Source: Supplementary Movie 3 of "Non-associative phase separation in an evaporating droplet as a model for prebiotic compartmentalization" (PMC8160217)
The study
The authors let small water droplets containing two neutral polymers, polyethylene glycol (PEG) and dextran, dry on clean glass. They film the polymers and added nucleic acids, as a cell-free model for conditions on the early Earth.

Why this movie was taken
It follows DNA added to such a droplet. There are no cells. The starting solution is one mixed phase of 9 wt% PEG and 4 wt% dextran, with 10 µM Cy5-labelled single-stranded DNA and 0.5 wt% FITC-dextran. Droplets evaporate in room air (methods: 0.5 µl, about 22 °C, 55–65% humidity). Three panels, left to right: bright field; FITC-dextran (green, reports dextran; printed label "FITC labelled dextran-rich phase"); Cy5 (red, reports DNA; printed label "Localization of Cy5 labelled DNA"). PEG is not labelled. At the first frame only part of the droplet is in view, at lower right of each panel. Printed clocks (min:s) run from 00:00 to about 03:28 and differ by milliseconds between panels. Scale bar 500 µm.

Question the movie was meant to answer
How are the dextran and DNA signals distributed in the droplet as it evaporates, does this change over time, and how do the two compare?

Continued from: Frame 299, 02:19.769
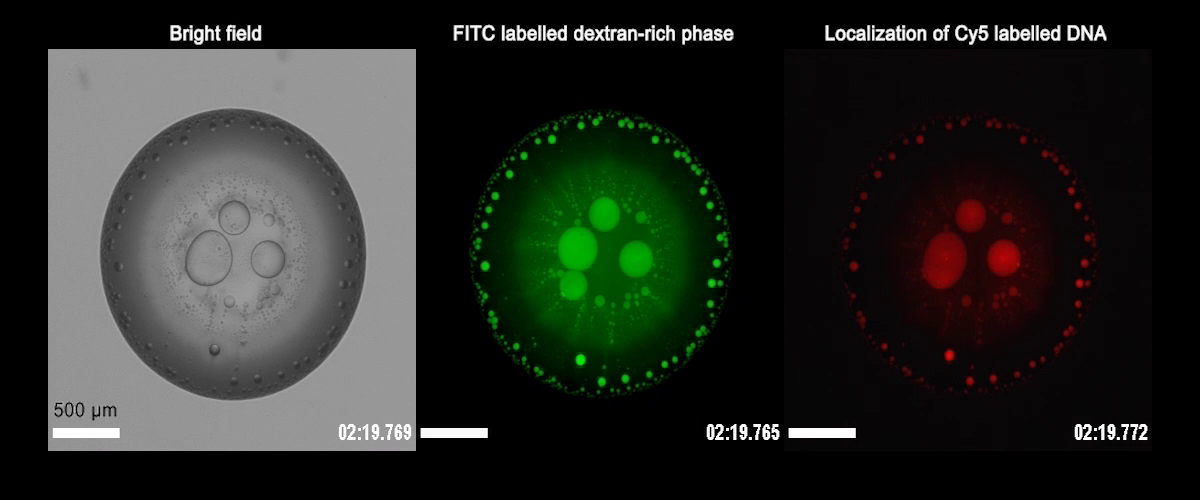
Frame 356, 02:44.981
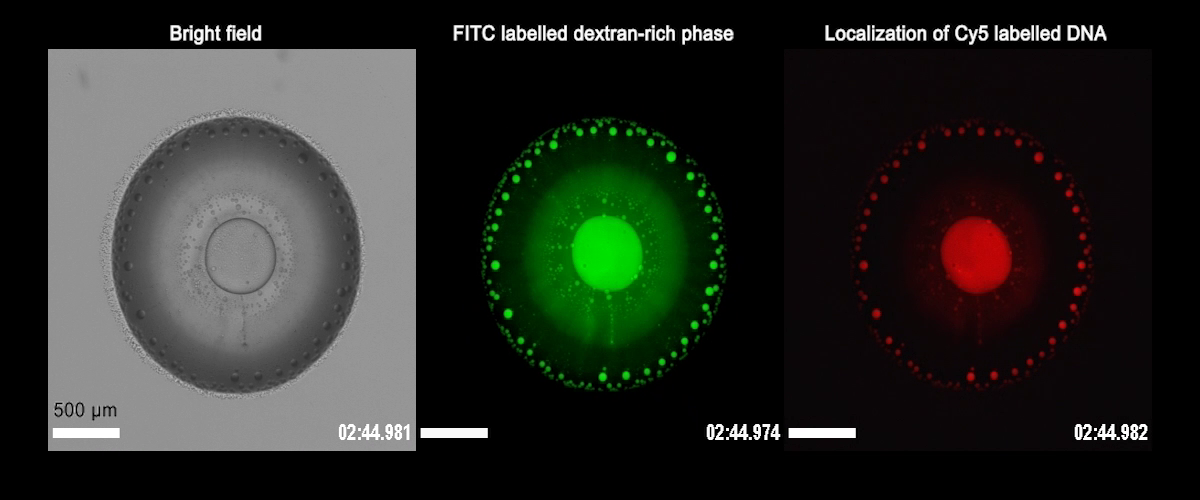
The last large dextran-rich domains fuse at the droplet's centre, pooling their DNA in one liquid body. One of the neighbours merges first and the remaining one, on the side of the former DNA streak, follows at about 02:33; within another 7 s the product relaxes to a round body, about 530 µm across by 02:45. A rim-derived droplet covers roughly 350 µm in 4.6 s, trailing dextran and DNA, and is probably absorbed soon after.

The late arrival is already about 30% brighter in Cy5-DNA than the main body before they touch, while its dextran signal is no higher. Just after the merger, DNA still shows two parts with the brighter one behind a curved internal boundary, though bright field shows one outline and dextran is nearly even. The domains therefore probably differed in DNA content; a thicker region should have brightened dextran as well. The DNA contrast mostly fades over the next 10 s or so, too fast for diffusion over hundreds of micrometres, so flow inside the body is likelier.

The droplet narrows by about 100 µm, leaving fine residue on the glass. Dextran- and DNA-containing domains still ring the margin, so collection is incomplete; faint signal around the central body suggests DNA enrichment rather than complete transfer.

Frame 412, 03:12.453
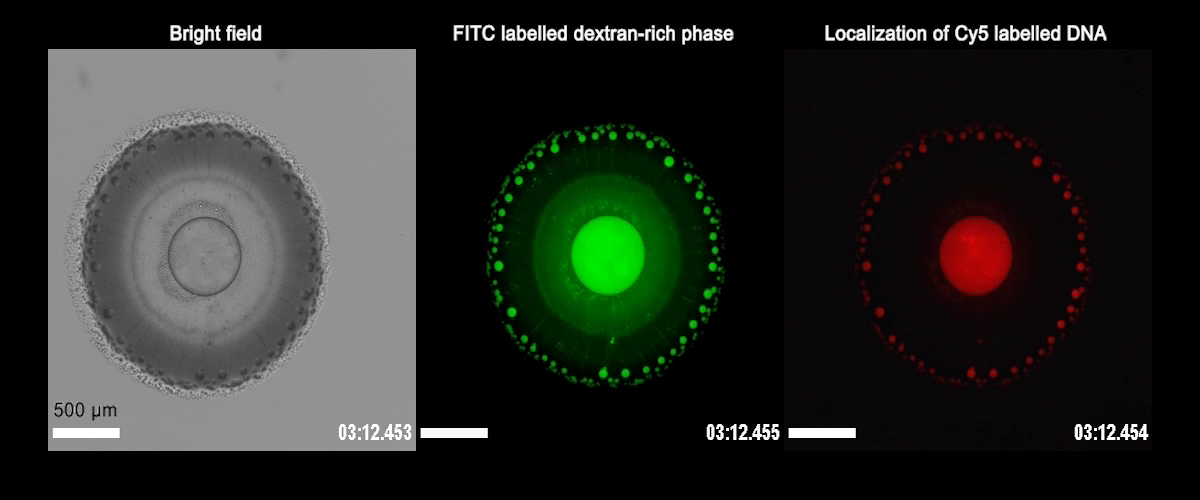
The central dextran-rich body is collecting the last fine domains near it while longer-range transport stalls. Fine droplets around it draw inward, mostly within about 10 s, and many vanish; the rest crowd against one flank as a crescent. The body stays round and widens only slightly, to roughly 540 µm, so absorption probably adds little, though flattening could also widen it.

Farther out, a small domain at the end of a radial tail holds its position while the tail fades, and rim domains remain beside the edge. Thickening fluid or adhesion to glass could hold them. The contact line becomes scalloped and retreats slightly, leaving a broader residue, probably polymer.

The dextran glow outside the body sharpens into a disc and narrows from about 1,230 to 1,120 µm, near a new bright-field ring. This could be a composition front or a thickness step moving inward. Cy5-DNA shows no matching disc: its surrounding glow shrinks toward the body, which stays bright, and beyond about 450 µm from the centre it ends close to background. DNA therefore appears more tightly confined than dextran, though rim domains retain some of both.

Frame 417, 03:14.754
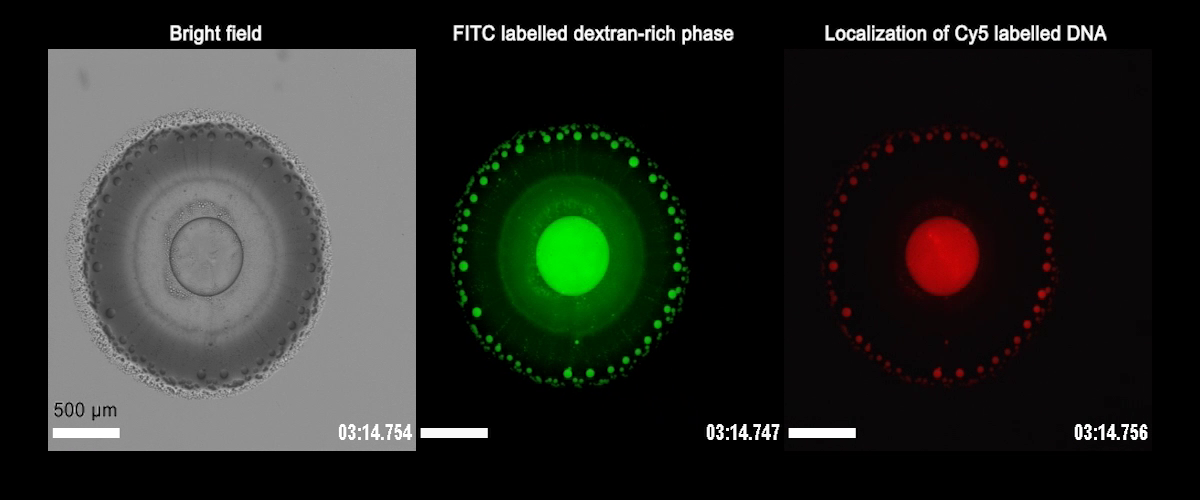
The system is nearly stalled over these two seconds, apart from one small, probable fusion. Near the outer edge of the dextran disc, where a stranded domain sits at the end of its radial tail, two closely spaced FITC-dextran dots give way to one round dot, with a faint Cy5-DNA dot matching it. This domain still keeps its distance from the central body, so the material is probably liquid enough to merge locally even though flow no longer carries it inward. A focus change could also blur two dots into one.

The large dextran- and DNA-rich body, the fine droplets crowded against it, the dextran disc and the rim domains keep essentially the same size and arrangement. The sideways jump and doubled image in the fluorescence panels are a field shift, since bright field barely moves; nothing has divided. DNA still lacks a matching disc, so it remains more tightly confined than dextran. A faint diagonal line within the DNA body has no clear dextran counterpart and is too weak to interpret.

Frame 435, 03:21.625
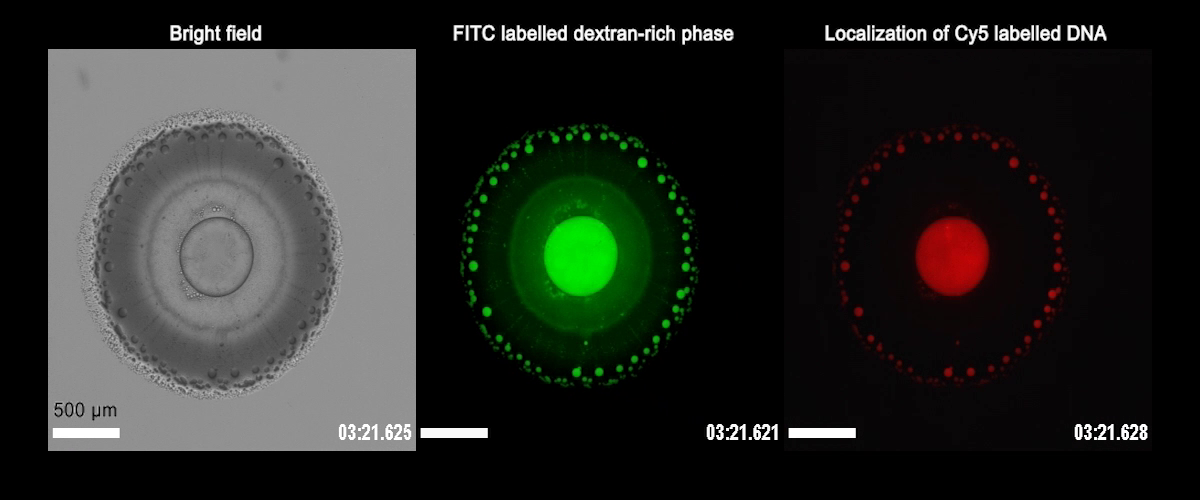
The central dextran-rich body is finishing its clean-up of nearby fine droplets while everything farther out stays stranded. In bright field, the crescent of droplets against its flank shrinks progressively over about 7 s, leaving small clusters at two places on the boundary. Faint FITC-dextran and Cy5-DNA patches persist there, so these remnants probably still hold both molecules. The missing droplets most likely fused with the body. Its width does not measurably change, but such small volumes would barely enlarge it, so dissolution or loss of contrast remains possible.

The stranded domain keeps its distance from the body, and the rim domains retain dextran and DNA, so long-range collection still looks arrested. The contact line shows no clear further retreat; the droplet's sideways displacement is a field shift.

The dextran disc and bright-field ring narrow slightly, the disc to about 1,070 µm, and the disc dims by roughly a tenth while the body keeps its brightness. An exposure change would dim both, so the surrounding fluid is probably thinning or losing dextran. DNA still has no matching disc. The diagonal line within the DNA body fades, leaving a faint spot nearer its edge; internal flow or redirected light could explain this.

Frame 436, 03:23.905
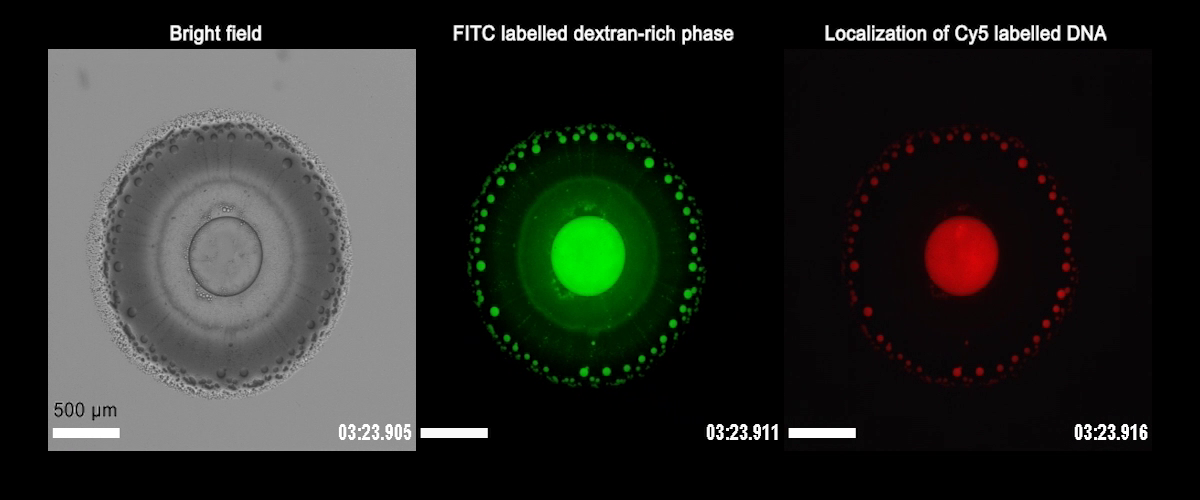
The system changes very little over these two seconds, and long-range collection of dextran and DNA remains arrested. The central dextran-rich body, the rim domains and the stranded domain all move sideways together by about 70 µm with their spacing preserved, which is a field shift and not transport. The two droplet clusters on the body's flank persist. Two seconds are too short to say whether uptake has slowed, though thickening PEG-rich fluid could drain slowly from between the droplets and the body.

Cy5-DNA still fills the body and marks the rim domains, while the dextran disc has no DNA counterpart, so the two distributions continue to differ there. The faint DNA spot within the body brightens into a short streak and moves slightly relative to the body during the shift, with no clear dextran match. That favours redirected light over a DNA-rich structure, though internal flow remains possible.

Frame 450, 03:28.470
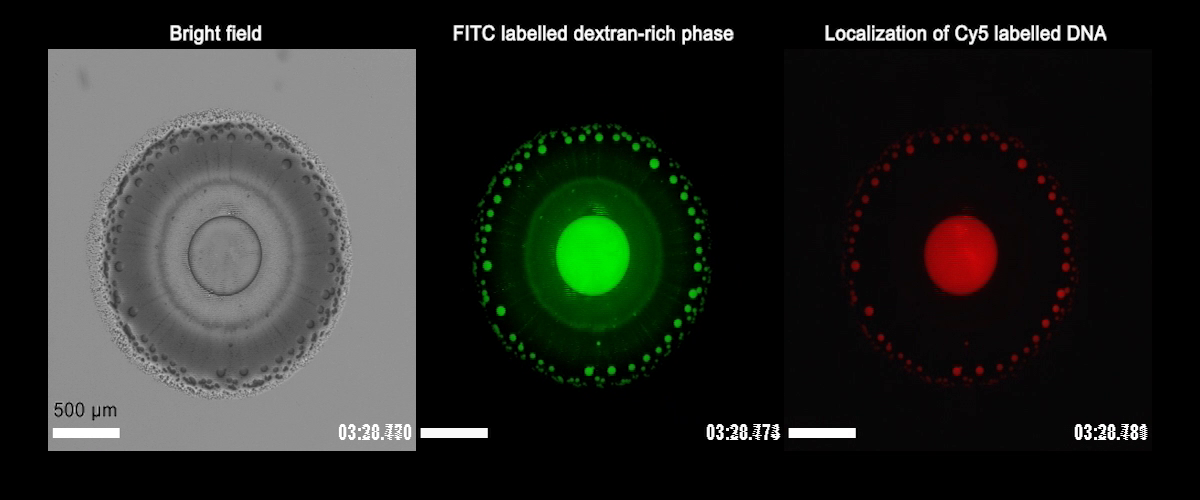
The central dextran-rich body is probably absorbing the last droplets at its flank. The two clusters shrink over about 4 s, then are no longer visible in bright field. FITC-dextran still shows them as striped remnants, because that image overlaps two time points. Fusion fits best, with the PEG-rich film between them finally draining, but dissolution is possible. The body stays round and about 545 µm across, as expected for such small additions.

Farther out, the stranded domain and rim domains keep their places and still carry dextran and DNA, so long-range collection remains arrested. The dextran disc shrinks to about 1,050 µm and dims by roughly another tenth while the body holds its brightness, so the fluid around the body is probably still thinning or losing dextran. The DNA streak inside the body fades without a dextran counterpart, again favouring redirected light.

Across the movie, drying has turned an apparently uniform mixture into dextran-rich domains that probably carried DNA inward and pooled it. DNA largely follows dextran, but the surrounding dextran disc still has no DNA match. Collection is strong but incomplete.

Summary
This cell-free droplet starts as an apparently uniform mixture of PEG, dextran and DNA. Drying removes water and concentrates the polymers until they probably separate into PEG-rich and dextran-rich liquids. Separation begins at the thin margin, where evaporation is known to be fastest in other drying droplets: faint FITC-dextran dots line the contact line by 00:05, clear spots by 00:07, and a second ring forms inside it by 00:25. Cy5-DNA marks rim domains from about 00:14, first on one side, and most inner-ring domains by 00:44. The contact line recedes steadily, from about 2.8 to 1.9 mm across by 02:45. From about 00:39 to 02:33 the inner domains move toward the centre faster than that retreat, probably carried by evaporation-driven flow; in similar droplets on clean glass such transport is attributed to Marangoni flow [PMC10847435]. From about 00:34 neighbours fuse and round up within seconds, as liquids do, leaving one DNA-rich body by about 02:34. This round body, about 530–545 µm across, then takes up nearby fine droplets until about 03:28, while rim domains and one domain at the end of a radial tail stay stranded, perhaps held by thickening fluid or adhesion to glass.

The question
The movie answers this clearly for where the signals go, but only partly for amounts. At 00:00 dextran and DNA both grade smoothly inward. At 00:25 dextran forms marginal domains, and DNA matches many at the rim but few in the inner ring. By 01:22 DNA matches nearly every large domain in a contracting ring. At 03:12 and 03:28 both fill the central body and still mark the rim domains. DNA therefore largely follows the dextran-rich phase, but a fainter dextran disc around the body, narrowing to about 1,050 µm and dimming by about a quarter over the last 16 s, has no DNA match. Brightness changes, variable thickness and unlabelled PEG prevent measuring partitioning or depletion.

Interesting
First, the dextran disc without matching DNA could mean that the surrounding phase retains dextran but little DNA, or could reflect a thickness step and weaker DNA detection. It dims while the central body does not, so the surrounding fluid is probably thinning or losing dextran. I am moderately sure the mismatch is real and unsure of its cause. Confocal sectioning with labelled PEG, calibrated intensities and swapped dyes would test this.

Second, the last domain to merge (about 02:33) was about 30% brighter in DNA than the main body beforehand but no brighter in dextran, and the contrast persisted across an internal boundary before mostly fading over about 10 s. Domains with different histories may carry different DNA, mixed by internal flow. I am moderately sure, because a thickness difference should also show in dextran; confocal imaging with two DNA colours and tracer beads would test it.

Third, stranding of the rim domains leaves separate DNA-containing compartments beside the central pool. I am confident that they persist, but not why. In related droplets inward Marangoni flow weakens late and outward capillary flow takes over [PMC10847435], which could also hold them. Bead microrheology, non-stick glass and altered humidity would test viscosity, adhesion and weakened flow; photobleaching recovery would test whether they still exchange DNA.

